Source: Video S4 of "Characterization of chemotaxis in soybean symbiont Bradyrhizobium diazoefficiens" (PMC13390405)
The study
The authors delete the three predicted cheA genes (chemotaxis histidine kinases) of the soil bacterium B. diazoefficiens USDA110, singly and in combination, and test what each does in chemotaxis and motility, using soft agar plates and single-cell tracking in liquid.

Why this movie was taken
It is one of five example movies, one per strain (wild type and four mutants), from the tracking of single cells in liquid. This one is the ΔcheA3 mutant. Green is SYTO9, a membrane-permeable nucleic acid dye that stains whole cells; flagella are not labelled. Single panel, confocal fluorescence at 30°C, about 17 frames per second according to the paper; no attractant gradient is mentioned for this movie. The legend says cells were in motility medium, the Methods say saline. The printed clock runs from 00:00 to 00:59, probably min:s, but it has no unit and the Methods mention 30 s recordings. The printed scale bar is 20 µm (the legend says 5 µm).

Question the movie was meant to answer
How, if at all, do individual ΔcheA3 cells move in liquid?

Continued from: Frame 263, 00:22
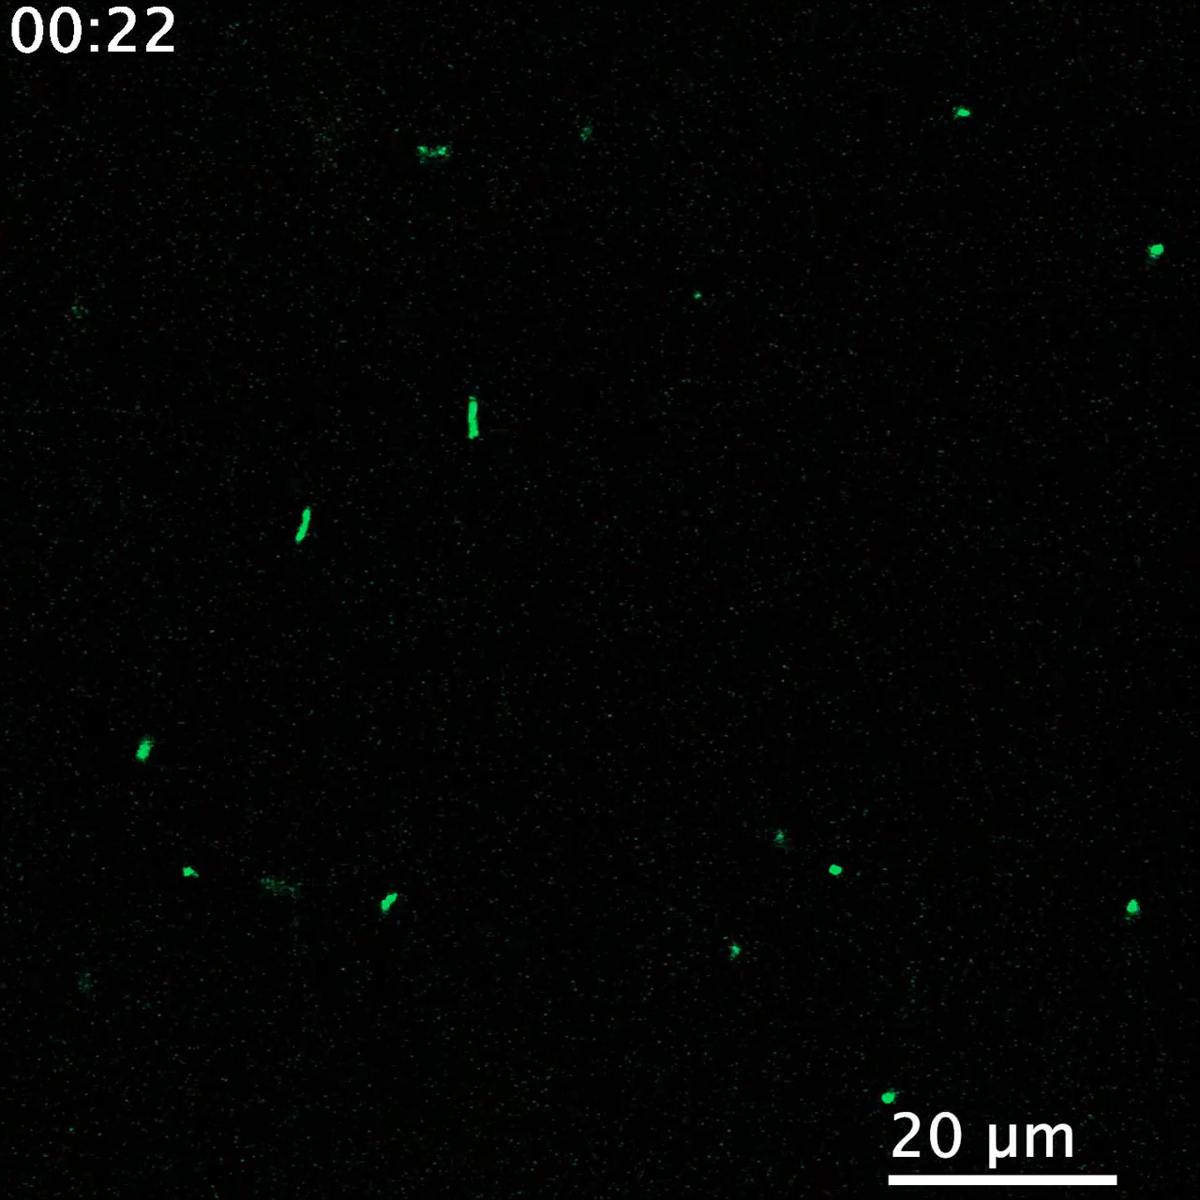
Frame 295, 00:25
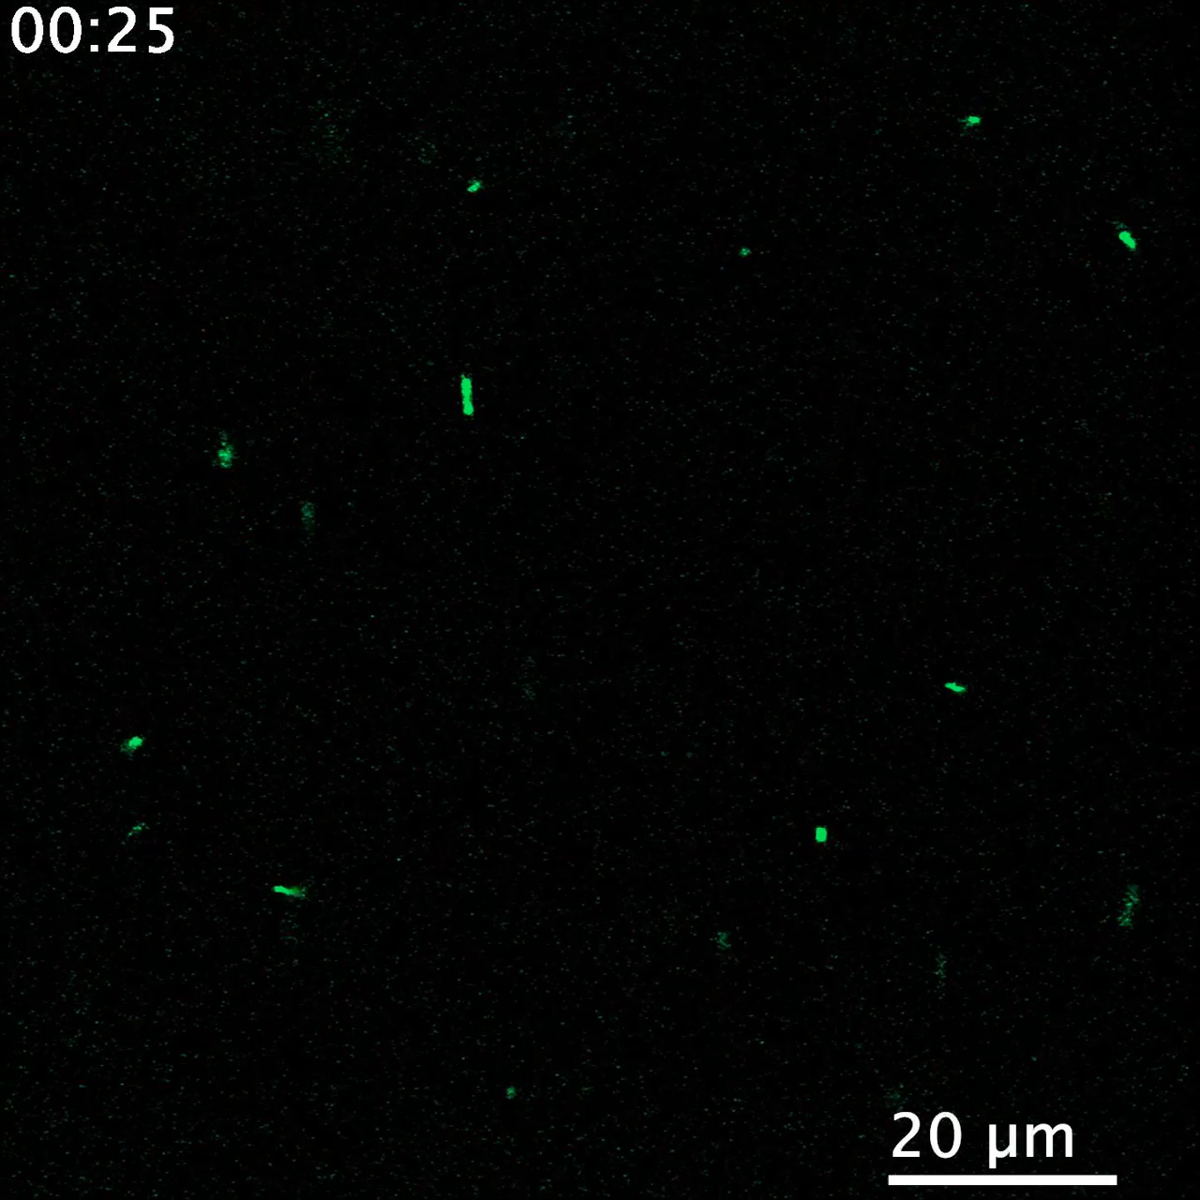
One ΔcheA3 cell now swims across the open liquid right of centre, the clearest long run so far. It is visible at every step for about 1 s by the clock and covers 30 µm at a steady 29 µm/s along a shallow arc, where diffusion would cover only about 1 µm. Its rod points nearly along the path when sharp, as a flagellum pushing on the long axis predicts. It makes no stop or sharp turn while in the plane. The pace matches the 29 µm/s reported for wild-type runs (PMC4823718).

Most other cells remain thermal: ten shift about 0.4-3.4 µm, with an r.m.s. near 1.7 µm over 2.5-3 s. The largest shift belongs to a compact cell at lower right that lingers, moves about 3 µm within a second, then lingers again; a brief push or a swap of cells could explain this. The left-edge cell turns roughly half a circle in one sense while shifting only about 1 µm, and the lower central rod fades in place, probably by leaving the focal plane.

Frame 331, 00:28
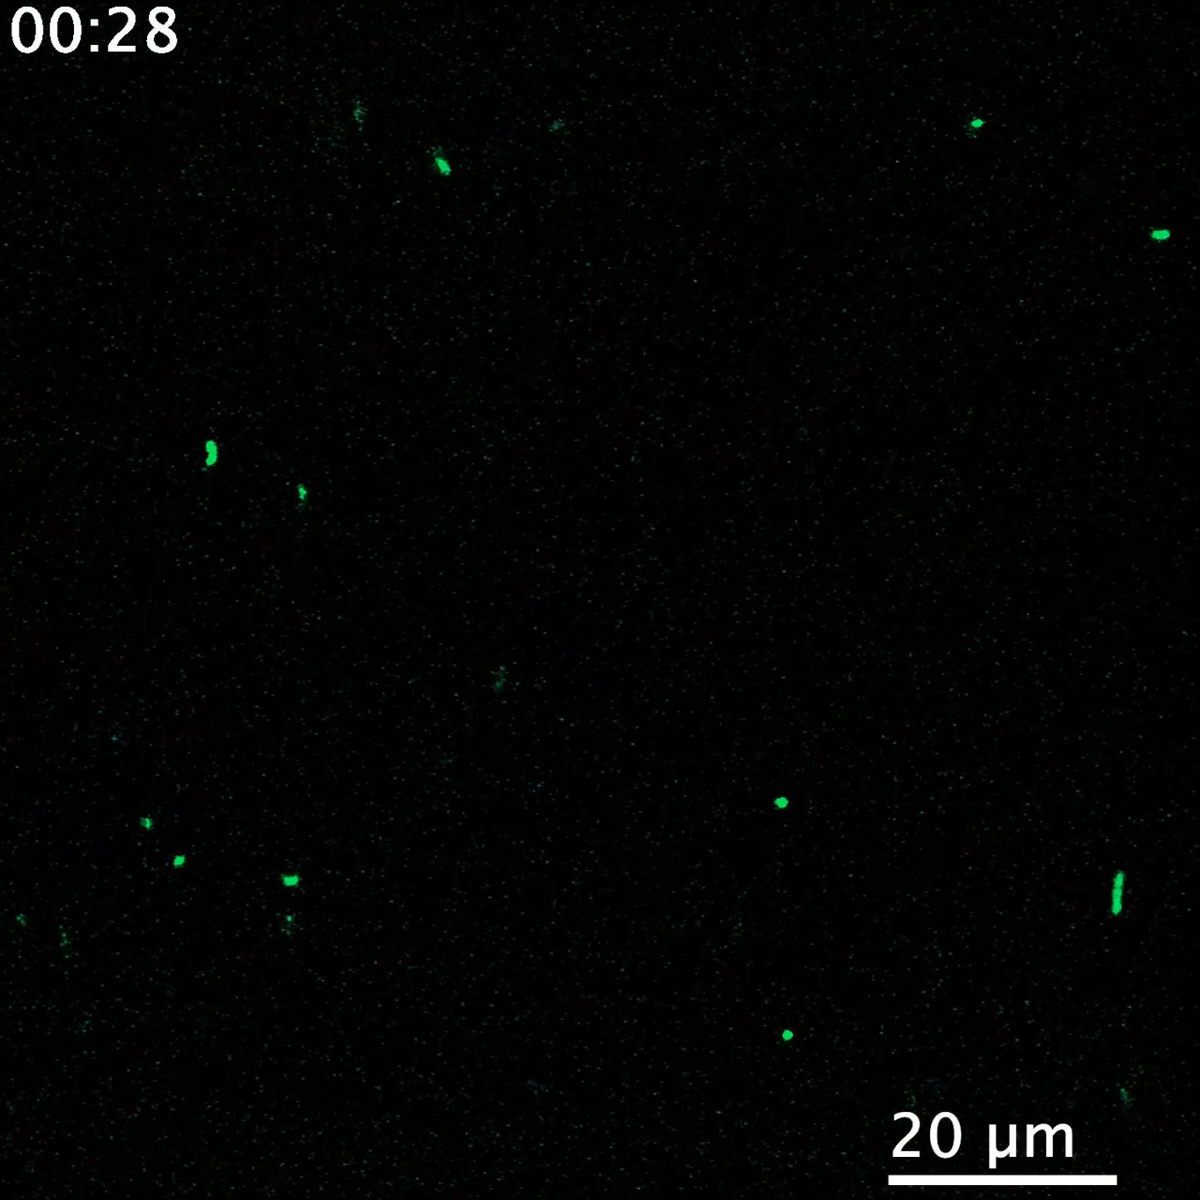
Another ΔcheA3 cell now reverses in view. Near the top, a compact cell swims upward about 4 µm in a third of a second, hovers within about 1 µm for some 0.3 s, then heads back the way it came at up to 16 µm/s. A stop followed by opposite travel is what a flagellar motor switching its sense of rotation would give, so reversal does not require CheA3. In another part of the top liquid, a small cell creeps about 6 µm in one direction within 0.7 s, probably under weak propulsion.

Most cells still diffuse. Ten matched cells shift about 0.5-3 µm over roughly 3 s, with an r.m.s. near 1.8 µm. The long rod in the upper left turns by roughly 25°, then dims along its length nearly in place, probably by tilting or sinking out of focus, while the rod at the right edge does the reverse.

One compact cell right of centre drifts about 4.5 µm in one fairly constant direction, under 2 µm/s, and disappears midway. Beside the lower-left group, a cell appears abruptly but then stays within about 1 µm for 2 s, so sudden arrival alone is weak evidence of swimming.

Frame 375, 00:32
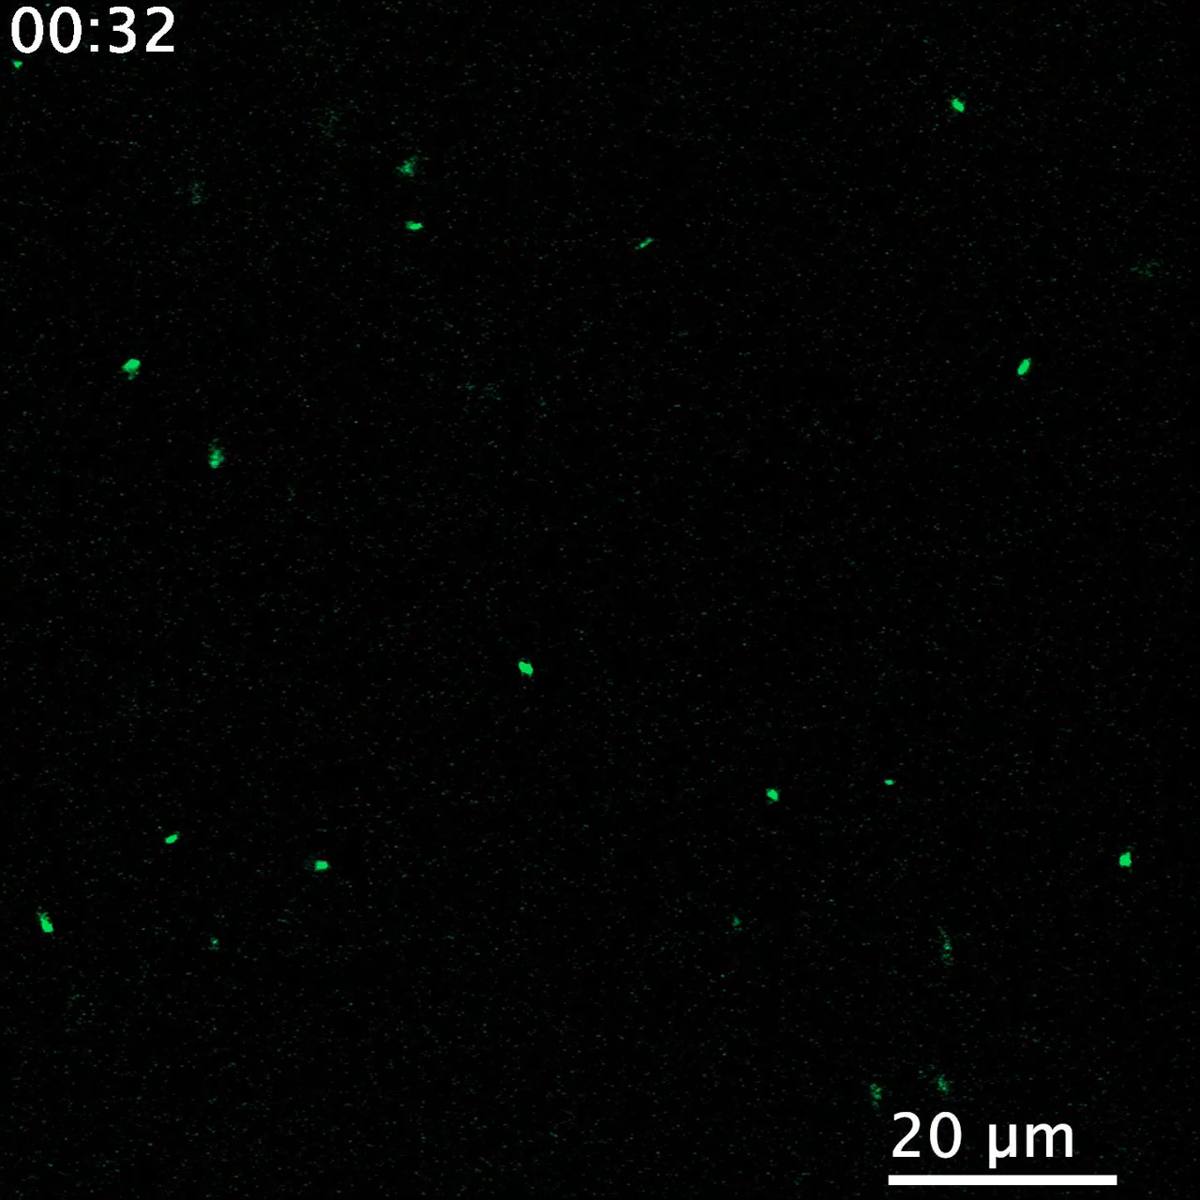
Several ΔcheA3 cells swim in these seconds. The cell that reversed near the top continues down its new path, lost for about half a second and then seen again in line, about 12 µm in a second in all. At the left, one darts past the slow upper-left rod at about 29 µm/s, and soon another crosses above it at about 12 µm/s, its rod along its track, before blurring out of focus.

Two bright cells, one on each side, also move about 4 µm in half a second with sightings at each step. That is several times the diffusive distance but slow for a run, so their propulsion is probably weak or partly directed through depth.

Most cells still show none. Nine matched cells shift about 0.7-3.1 µm over nearly 4 s, with an r.m.s. near 2.3 µm, close to 0.3 µm²/s. The long rod at the right swings its axis by roughly 45° and partly back, then shortens from about 3.5 to under 2 µm, probably by tilting, while its centre shifts only about 3 µm. The central cell sharpens from haze nearly in place.

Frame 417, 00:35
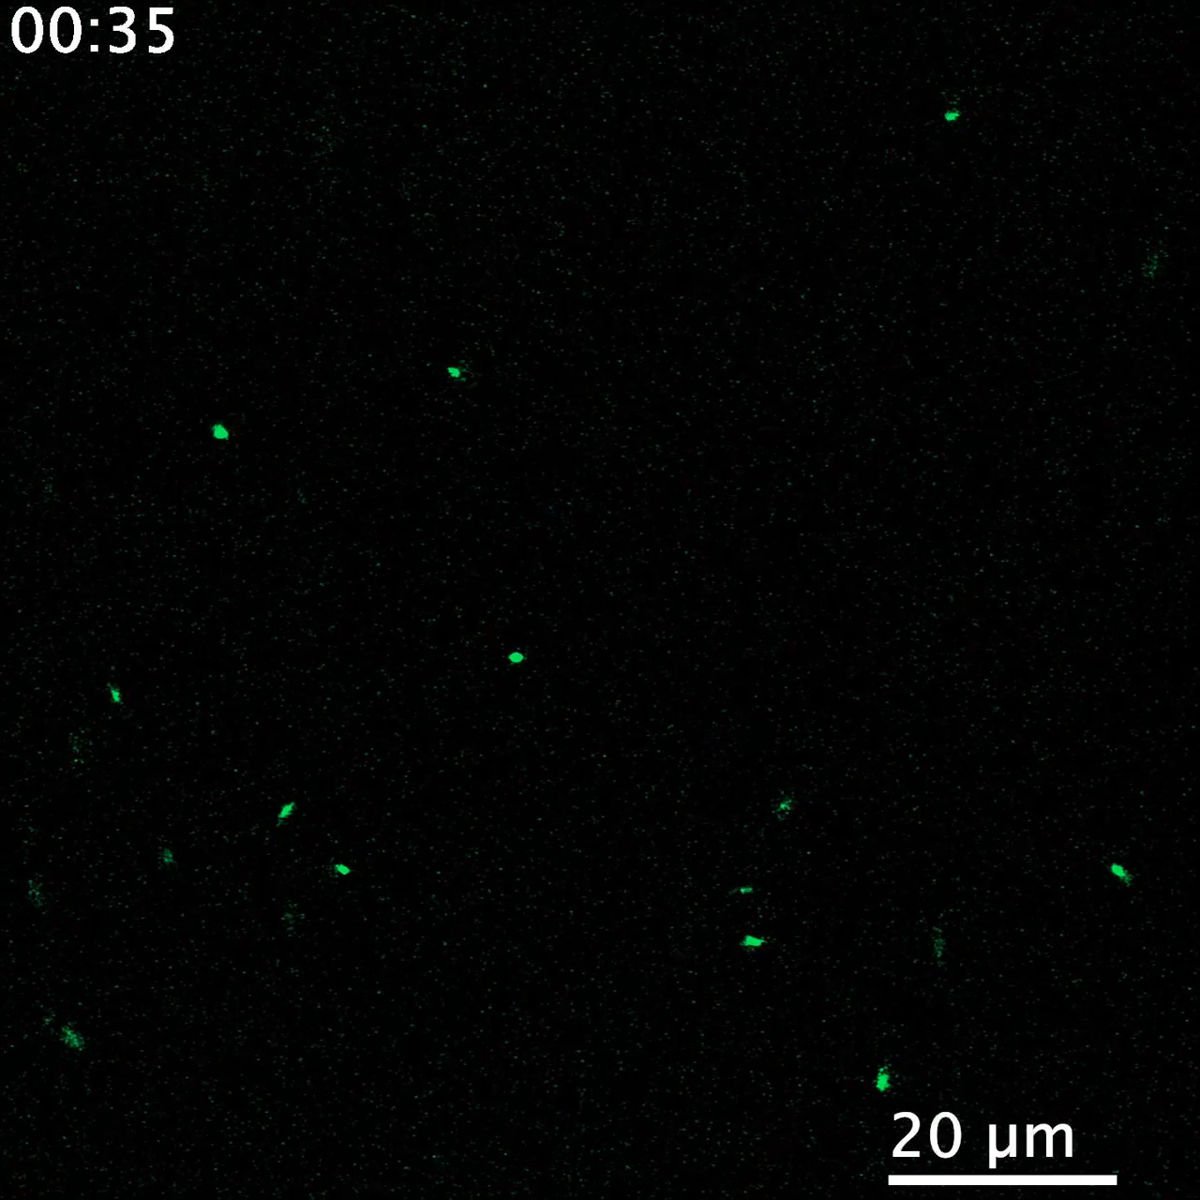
ΔcheA3 swimmers again cross the plane. In the upper right, a cell holds still for a fraction of a second, then runs toward the middle at about 27 µm/s. Close by, a slower one moves away from an idle cell, turns back and changes heading again at roughly 5-15 µm/s, so ΔcheA3 cells can redirect more than once. Above the centre, a third advances nearly 6 µm in a straight line at about 8 µm/s.

The rest wander thermally. Over about 3.5 s, eleven shift roughly 0.7-2.9 µm in mixed directions, with an r.m.s. near 1.7 µm, giving about 0.2 µm²/s.

Their turnover is mostly slow passage through depth. At lower left, one rod rises from haze, sharpens and fades again within about 2 s while staying within about 3 µm. The long rod at the right edge comes into focus, turns by about 80-90° in one sense, then fades with little travel; tilt could exaggerate that turn.

Above the scale bar, one cell vanishes as another sharpens 8 µm away. The second was already there as haze, so this is not a run between the two places.

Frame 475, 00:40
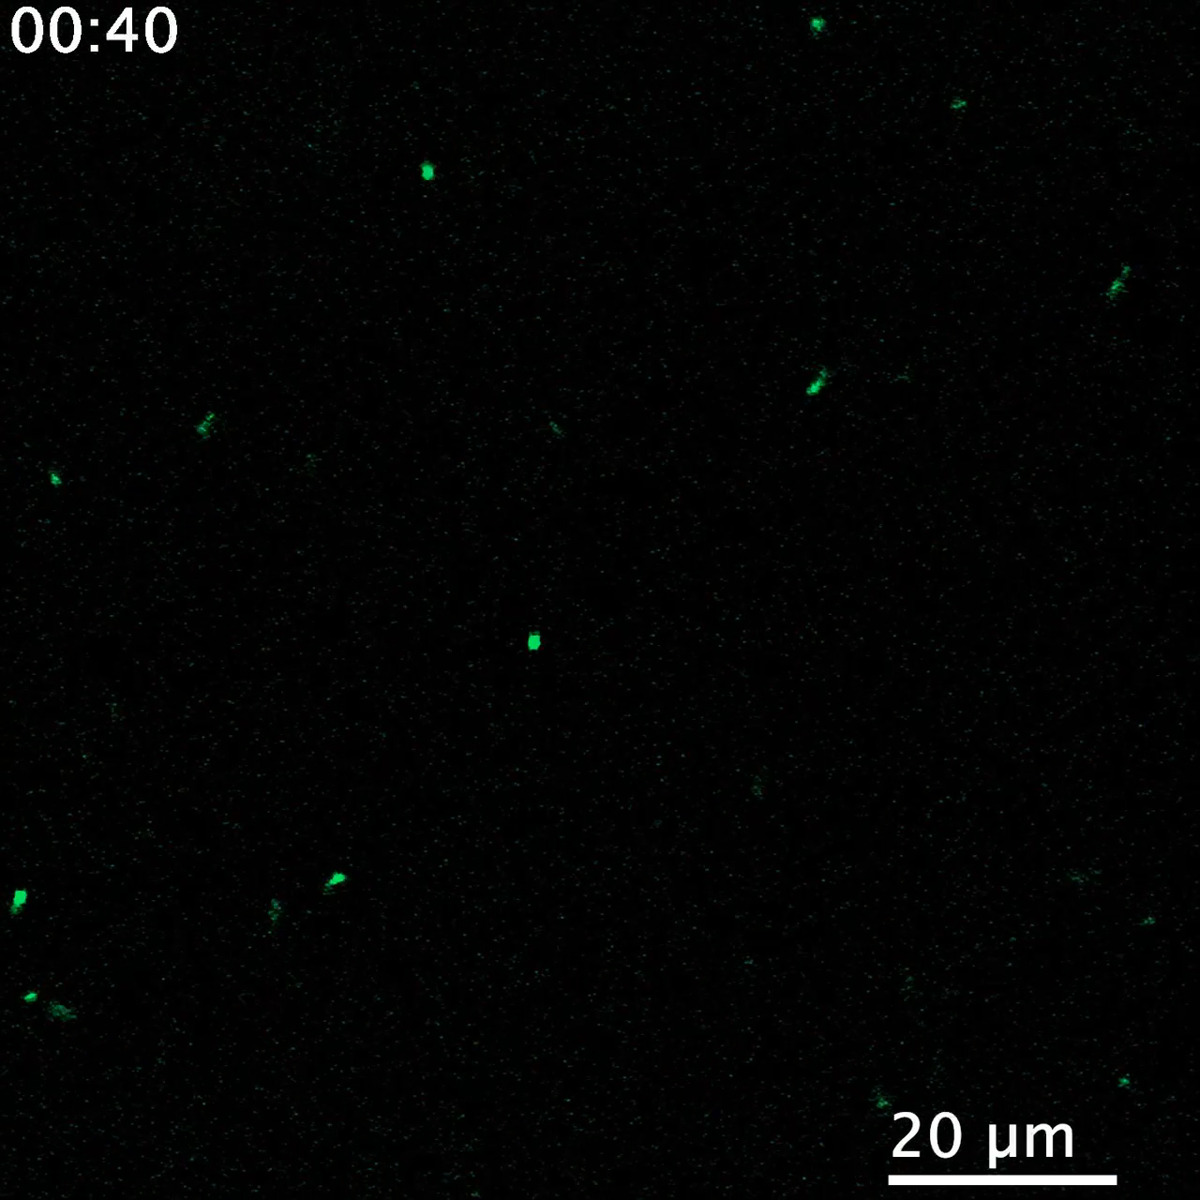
Most ΔcheA3 cells still wander without evident propulsion, but two more swim. Above the scale bar, a compact cell moves away from beside an idle one and covers about 8 µm in half a second, near 15 µm/s. At the end, another crosses above the centre at about 23 µm/s, its profile drawn out along its path. Neither turns before it leaves the plane.

Over nearly 5 s, thirteen matched cells shift about 0.9-4.6 µm, with an r.m.s. near 2.3 µm, again close to 0.26 µm²/s. The largest shift belongs to a hazy cell above the scale bar that creeps in one general direction at about 1 µm/s, too slow for an ordinary run.

In the lower-left group, one rod seems to jump about 10 µm within a second. In fact it dims to haze where it was while a hazy neighbour sharpens, so two cells are changing depth. Likewise, a rod at the left disappears for about 3 s and returns within 1 µm.

Near the upper right, a long rod rises from haze and turns by roughly 30-40° while its centre moves under 2 µm, fitting thermal rotation and tilt.

